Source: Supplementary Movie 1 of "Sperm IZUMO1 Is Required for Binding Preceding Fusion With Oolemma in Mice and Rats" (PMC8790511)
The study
The authors disrupt Izumo1, a sperm membrane protein gene already known from mouse work on fertilization, in rats using CRISPR/Cas9, and test how the sperm interact with eggs in vitro.

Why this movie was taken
It is the control, with sperm from Izumo1 heterozygous (one mutant copy, 7-bp deletion) male rats; a companion movie shows Izumo1 knockout sperm. Rat eggs had their cumulus cells removed with hyaluronidase and their zona pellucida removed with collagenase, then were inseminated in HTF medium at 1 × 10^5 sperm/mL. Single panel, light microscopy without fluorescent markers: the large round bodies are eggs, the thin filaments are sperm. Filmed after 5 h of insemination; 300 frames. Frame interval and scale are not given, and no clock or scale bar is printed.

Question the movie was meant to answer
How do the sperm behave in relation to the egg surface at this time after insemination?

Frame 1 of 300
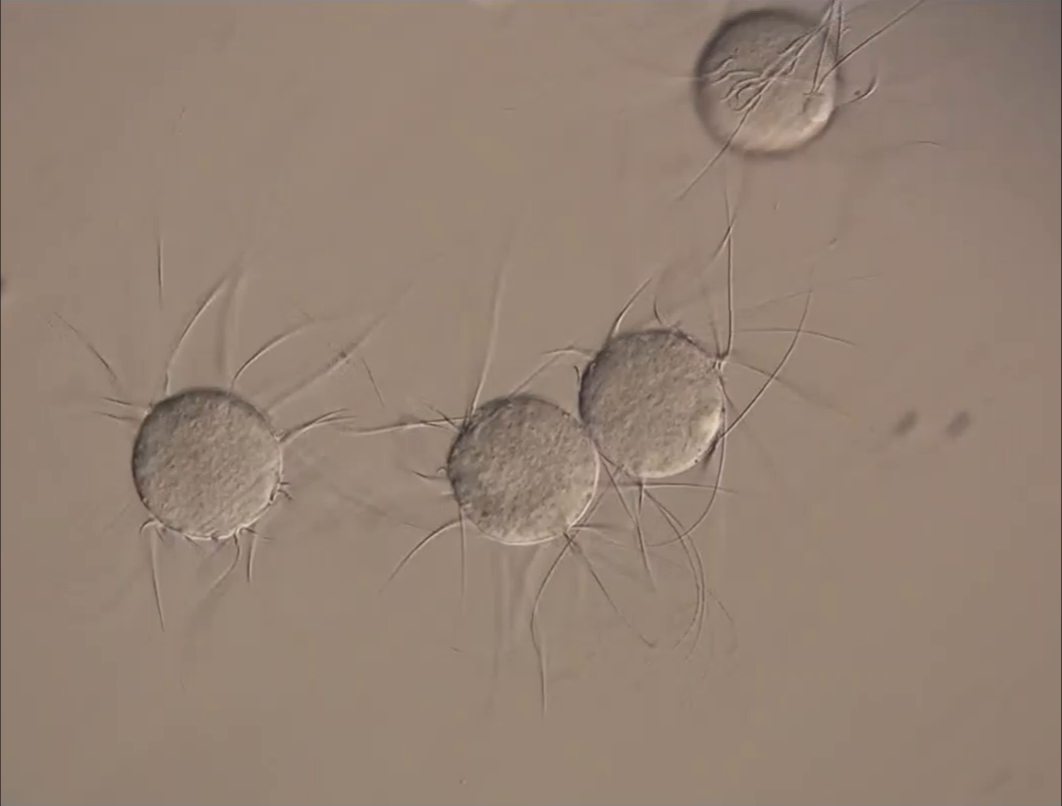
These are four rat eggs stripped of cumulus and zona, so sperm meet the egg plasma membrane directly. Work mainly in mice shows that the acrosome reaction exposes IZUMO1 on the sperm head, where it binds JUNO on the egg. This adhesion precedes membrane fusion, which needs other sperm proteins as well. Heterozygous males should make competent sperm: developing spermatids share gene products through cytoplasmic bridges, so even sperm carrying the mutant allele probably receive some IZUMO1. This control therefore shows what sperm do at a bare egg surface when IZUMO1 is available, for comparison with the knockout.

Five hours after insemination, every egg carries many sperm. Their flagella converge on the egg margin and radiate outward, as expected if the heads are held at the membrane while the tails stay free. On the uppermost egg, several sperm lie across the face. Few sperm are clearly free in the surrounding medium, which suggests retention at the eggs rather than chance contact. The short projections at the rims may be heads or tails leaving the focal plane. The eggs remain round, with evenly granular cytoplasm and no sign of lysis.

One still cannot show whether the tails are beating or the attachments hold, and without a DNA or membrane marker, binding cannot be told from fusion.

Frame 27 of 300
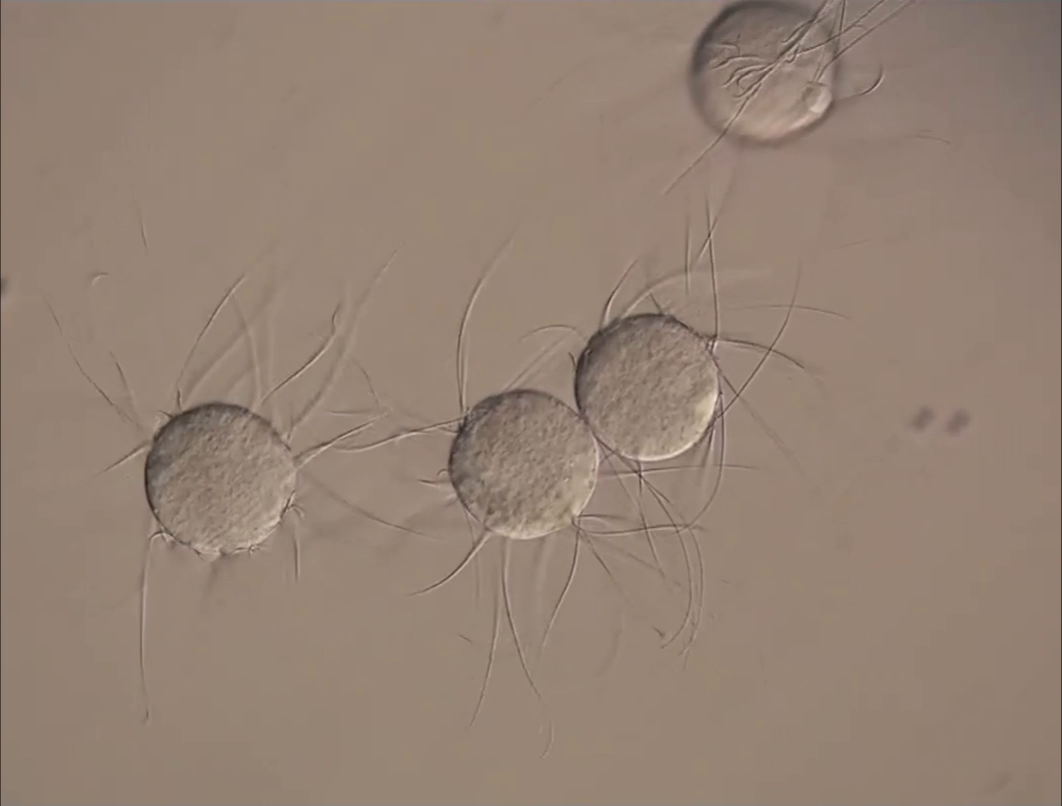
The attached sperm are alive and beating against a firm hold. Around the three lower eggs, flagella change bend and direction between sampled frames while many of their bases stay at the same places on the egg margin. This supports the earlier reading that the heads are anchored and the tails free. Axonemal dyneins, powered by ATP, drive such bending, so these sperm still have energy after five hours, and their thrust has not visibly dislodged them. IZUMO1–JUNO adhesion probably contributes, but only the knockout comparison can test that.

The isolated egg edges toward the touching pair as the pair shifts slightly the other way, so stage drift alone cannot explain it; the beating tails probably push the eggs, though fluid flow could add to it. On the uppermost egg, the sperm across the face barely change, so some may be immotile. In mouse and hamster, tail beating usually stops around fusion, so the vigorous sperm are probably bound but unfused; stillness alone would not prove fusion.

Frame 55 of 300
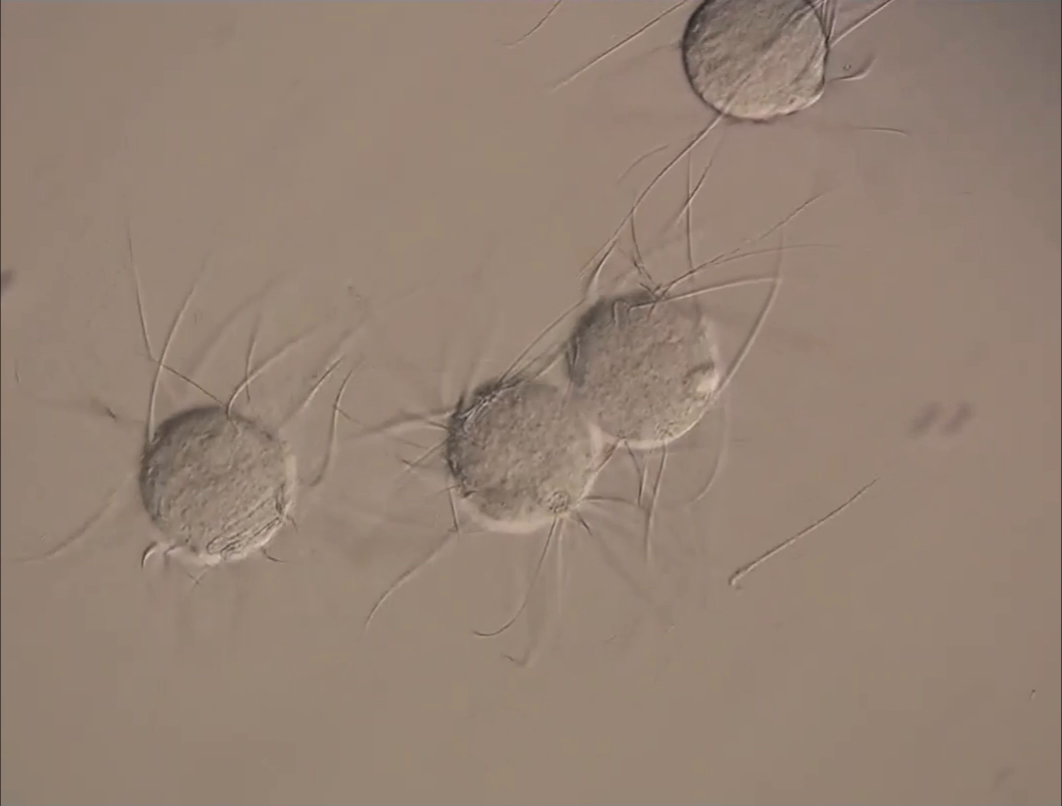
Sperm are held over the faces of the eggs as well as around their margins. A change of focal plane now cuts the three lower eggs nearer a surface and brings short, curved forms into view on them; these are probably falciform (hooked) rat sperm heads with their proximal tails. Binding over much of the egg fits work in mice, where JUNO covers most of the egg membrane but is sparse over the meiotic spindle. The flagella keep changing bend, and several clusters persist at their bases, so adhesion still resists their thrust.

One sperm to the side of the touching pair is unattached, and its hooked head shows clearly. It swims head first past the pair, covering roughly two thirds of an egg diameter while its tail bends from side to side. Free sperm with progressive motility are therefore present, and others may lie out of focus.

The egg farther from the isolated one shows a pale, rounded body near its edge, perhaps a polar body or fertilization cone. The same patch of this egg already looked pale in the first frame, so refocusing has probably outlined an existing structure, and it does not establish fusion. The sperm across the uppermost egg's face have blurred, leaving their apparent stillness unresolved.

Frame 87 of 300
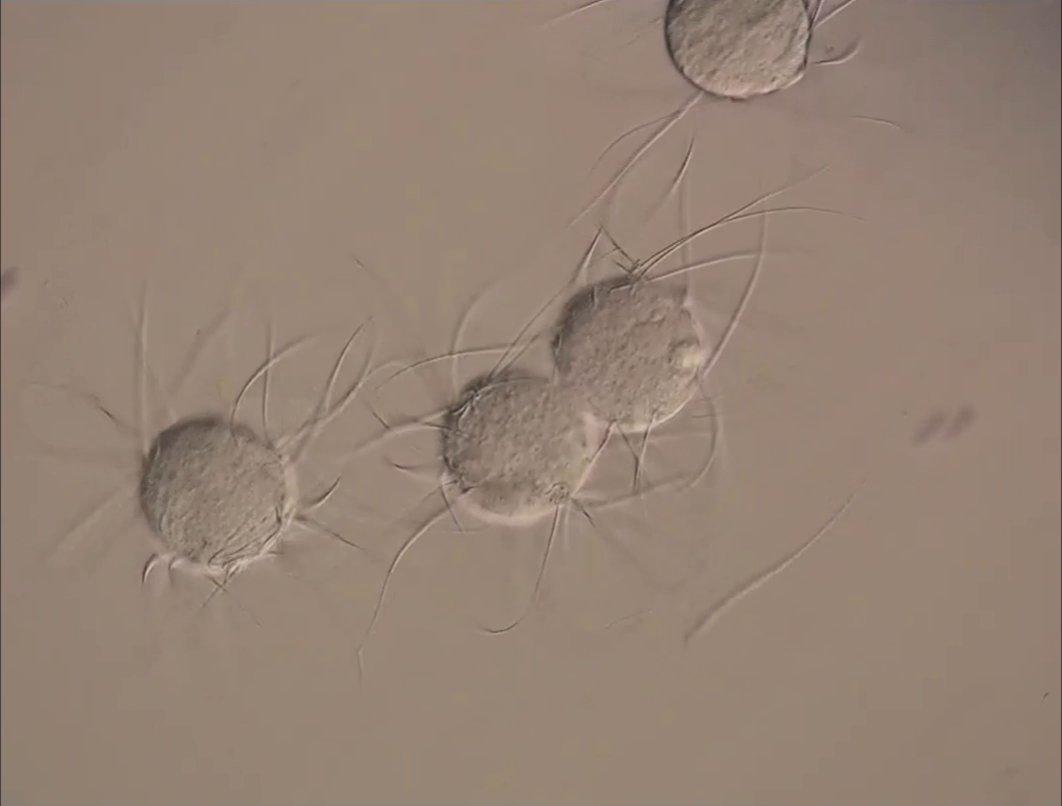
The sperm–egg attachments hold while the attached cells differ in activity. On the isolated egg and along the facing side of the touching pair, flagella sweep into new arcs between sampled frames, yet their bases stay on the same patches of membrane. Other tails, including a hook-tipped one below the pair and several beneath the uppermost egg, keep nearly the same shape and travel with their eggs. These quieter sperm may be energy-depleted, dead or fused; stillness cannot separate these states.

The pair and the uppermost egg drift in roughly the same direction, while the isolated egg shifts about a twelfth of its diameter the opposite way. The pair's long axis also turns by about 4°, and its surface landmarks turn with it, so the two eggs move as one unit rather than spinning separately. Thrust from many differently directed tails probably largely cancels, leaving this small residue, though flow may contribute. The pale body persists without clear growth, giving no sign of active extrusion.

The unattached sperm keeps swimming head first, gaining about another half egg diameter as its tail swings and its head begins to blur. It passes the pair without attaching.

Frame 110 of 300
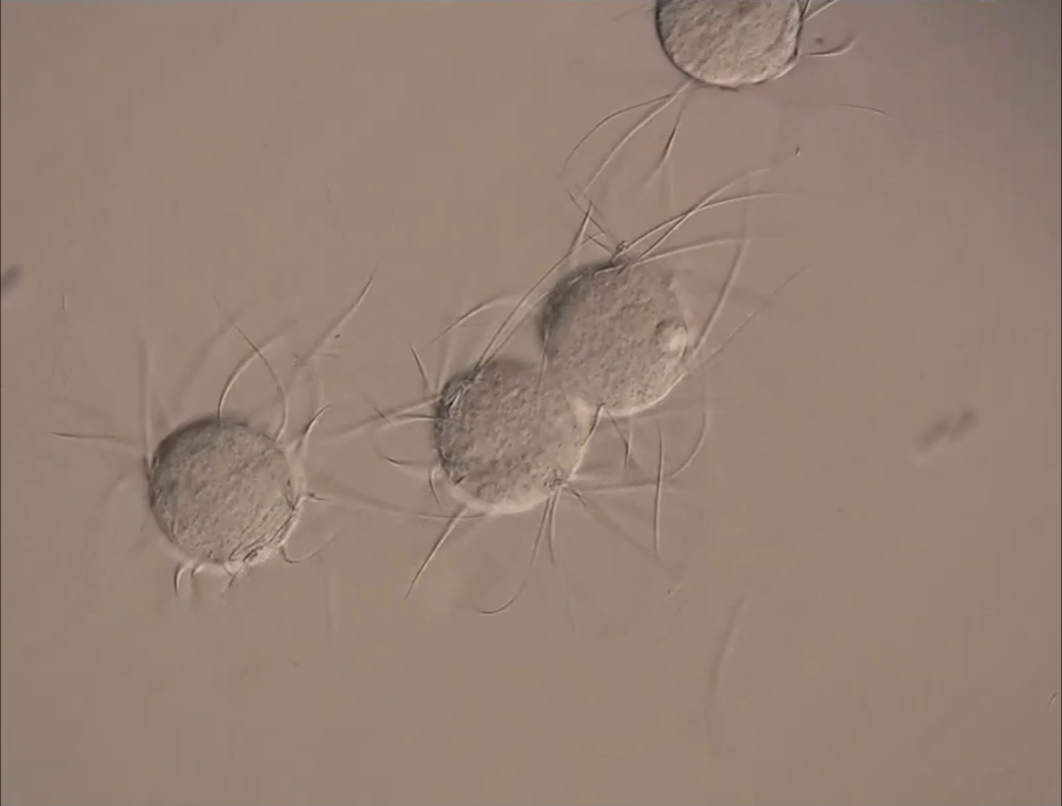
The sperm thrust continues without visibly breaking the adhesions, and on the isolated egg it may now be producing torque. Two short curved sperm and a neighbouring tail base all shift the same way around that egg's margin, suggesting that the whole cell turns by about 7° with its attached sperm rather than the sperm sliding along the membrane. The granular cytoplasm turns by a similar amount, and the pair's long axis turns the same way. Refocusing could mimic part of this. Such a turn would need uneven tail thrust, perhaps aided by flow. The egg again edges toward the pair, which drifts the opposite way.

Flagella between them keep rebending from persistent bases, while the hook-tipped tail below the pair simply travels with its egg.

The unattached sperm swims on for most of an egg diameter, away from the eggs, and blurs as it leaves the focal plane. Another sperm briefly appears near the uppermost egg. Free, motile sperm therefore coexist with bound ones. The pale body shows no clear growth, and fusion remains untested.

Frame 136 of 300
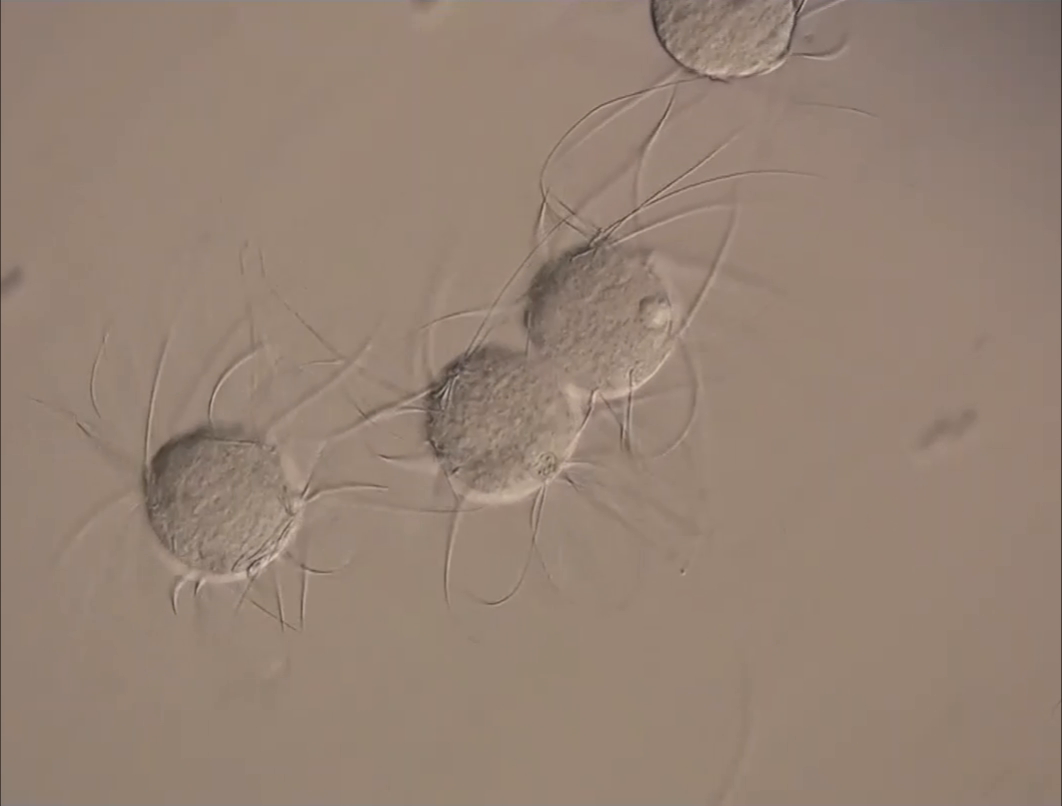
The bound sperm keep driving their tails, and adhesion keeps pace: no sperm visibly detaches. One flagellum beneath the lower egg of the pair shows this best. It swings between nearly straight and strongly bowed, returning to similar positions, while its base stays at the same place on the egg margin. Such repeated reversal is active beating about an anchored head, and tails on the isolated egg behave similarly. The arcs beneath the uppermost egg also deepen, so at least some sperm I had called quiet are probably still motile, or being deflected by neighbours.

The pair drifts and its long axis turns by about 3°, with the pale body following, so the two eggs seem to move as a loose unit. The isolated egg rocks back and forth but ends turned by roughly 8° in the same sense, carrying its sperm with it. Uneven tail thrust could do this, aided by flow; that all three eggs turn the same way suggests either a shared flow or coupling through the tails that cross between them. The blurred free sperm keeps swinging and swims out of view. Nothing yet indicates fusion.

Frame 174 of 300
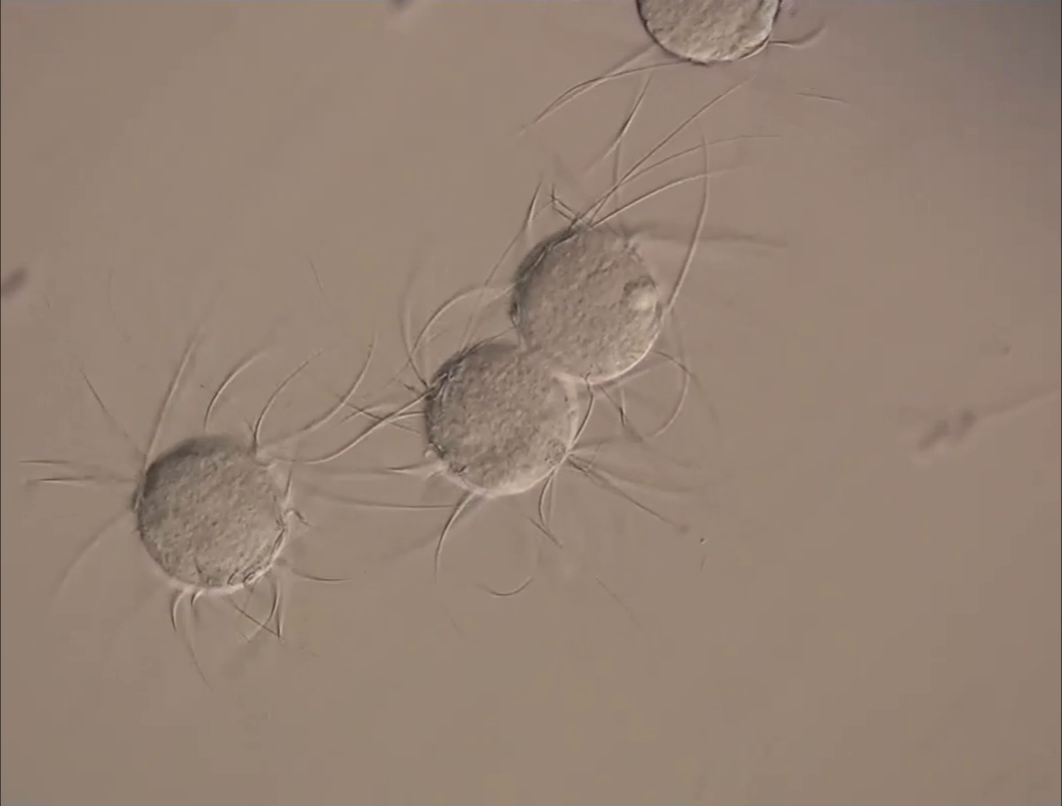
Adhesion still holds across the eggs, while uneven forces gently reorient them. The pair's long axis turns about 7° further, and the pale body and the granular spot near the lower egg's edge follow, so these two eggs still move as a loose unit. The isolated egg moves about a seventh of its diameter, mostly sideways to the pair and slightly away from it, which carries it round the pair in the same sense as the pair's own turn. No steady pull draws them together in this interval; shifting tail thrust plus flow would fit better.

Flagella between the eggs keep rebending around persistent clusters of bases. One base on the isolated egg's facing margin appears much farther around than the short sperm beneath have moved, so whole-egg rotation cannot explain it; a different sperm coming into focus is likelier than sliding along the membrane. My "single" bowed flagellum beneath the pair may be two overlapping tails.

Another blurred free sperm enters from the far side of the debris that lies beyond the pair. Its tail swings and it advances past the debris, head toward the eggs, so motile sperm are still arriving from the medium. Fusion remains untested.

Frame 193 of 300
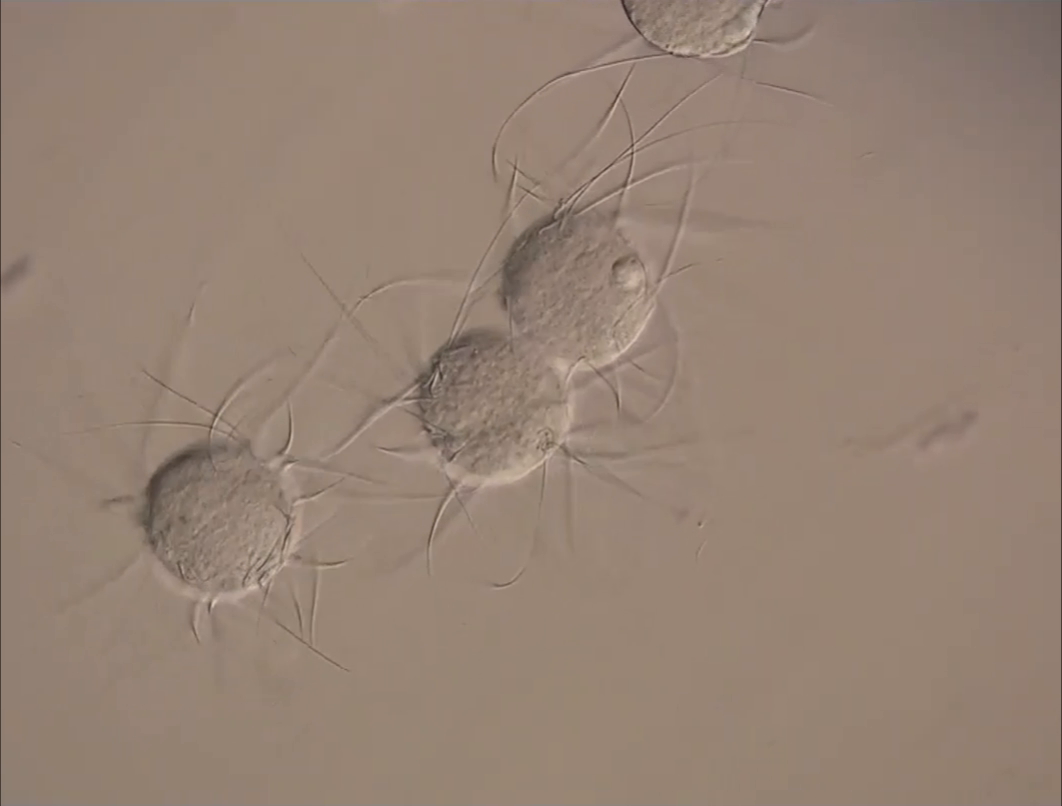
Bound sperm keep thrusting, and no attachment visibly breaks. On the isolated egg, upper-margin tails swing to the opposite side and one curls back over the egg. Beneath the uppermost egg, a long tail bends progressively into a deep arc reaching the sperm crowded on the pair. This strengthens the case for activity among sperm I first called quiet, though contact or flow could add some bending.

The hook-tipped curve below the pair keeps its shape and now joins a tail rooted at the lower egg's margin; slight refocusing probably reveals the link. Lasting attachment therefore does not require vigorous beating, but a still tail remains no proof of fusion.

The pair turns a couple of degrees further in the same direction, while the isolated egg barely changes its distance from it. The pale body is sharper but not clearly larger. The blurred free sperm does not stay at the debris: its tail swings from side to side and its head moves past the debris toward the pair, by somewhat under half an egg diameter, so it is progressively motile.

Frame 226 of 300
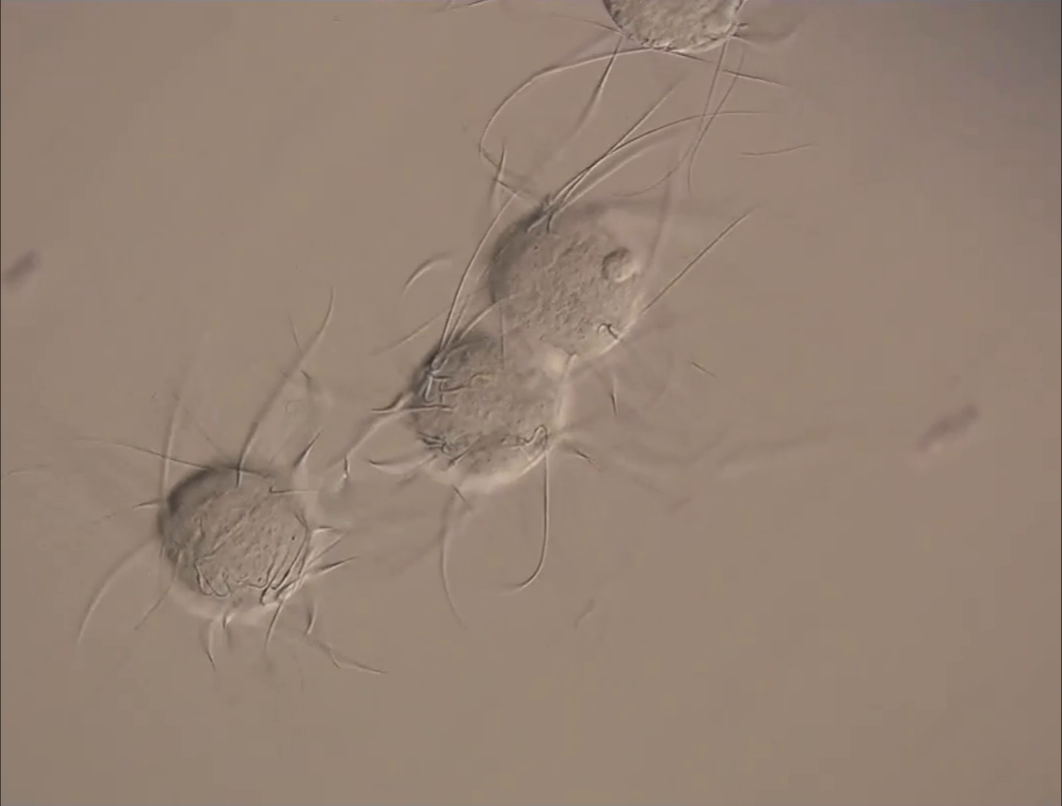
The sperm remain anchored while their tails keep working, and refocusing now shows more of the anchorage. Curved outlines crowd the lower faces of the isolated egg and the pair's lower egg, probably falciform heads and proximal tails already bound there; nothing shows a new wave of binding. The granular spot I used as an egg landmark resolves into a hooked form continuous with the steady tail below, so it was probably part of an attached sperm.

On the isolated egg's upper margin, a tail curled back over the egg extends into a long, gently wavy shape, its base staying with the membrane. On the pair's upper egg, a short curve becomes a long, nearly straight tail, partly through refocusing. The isolated egg moves about a sixth of its diameter, partly toward the pair, whose axis turns about 5° further in the same sense. The eggs thus keep turning together, as sustained uneven thrust or a shared flow would produce.

The free sperm beyond the pair swims nearly an egg diameter closer and reaches the outer tips of the pair's bound tails, still unattached. The pale body is not clearly larger, and fusion remains untested.

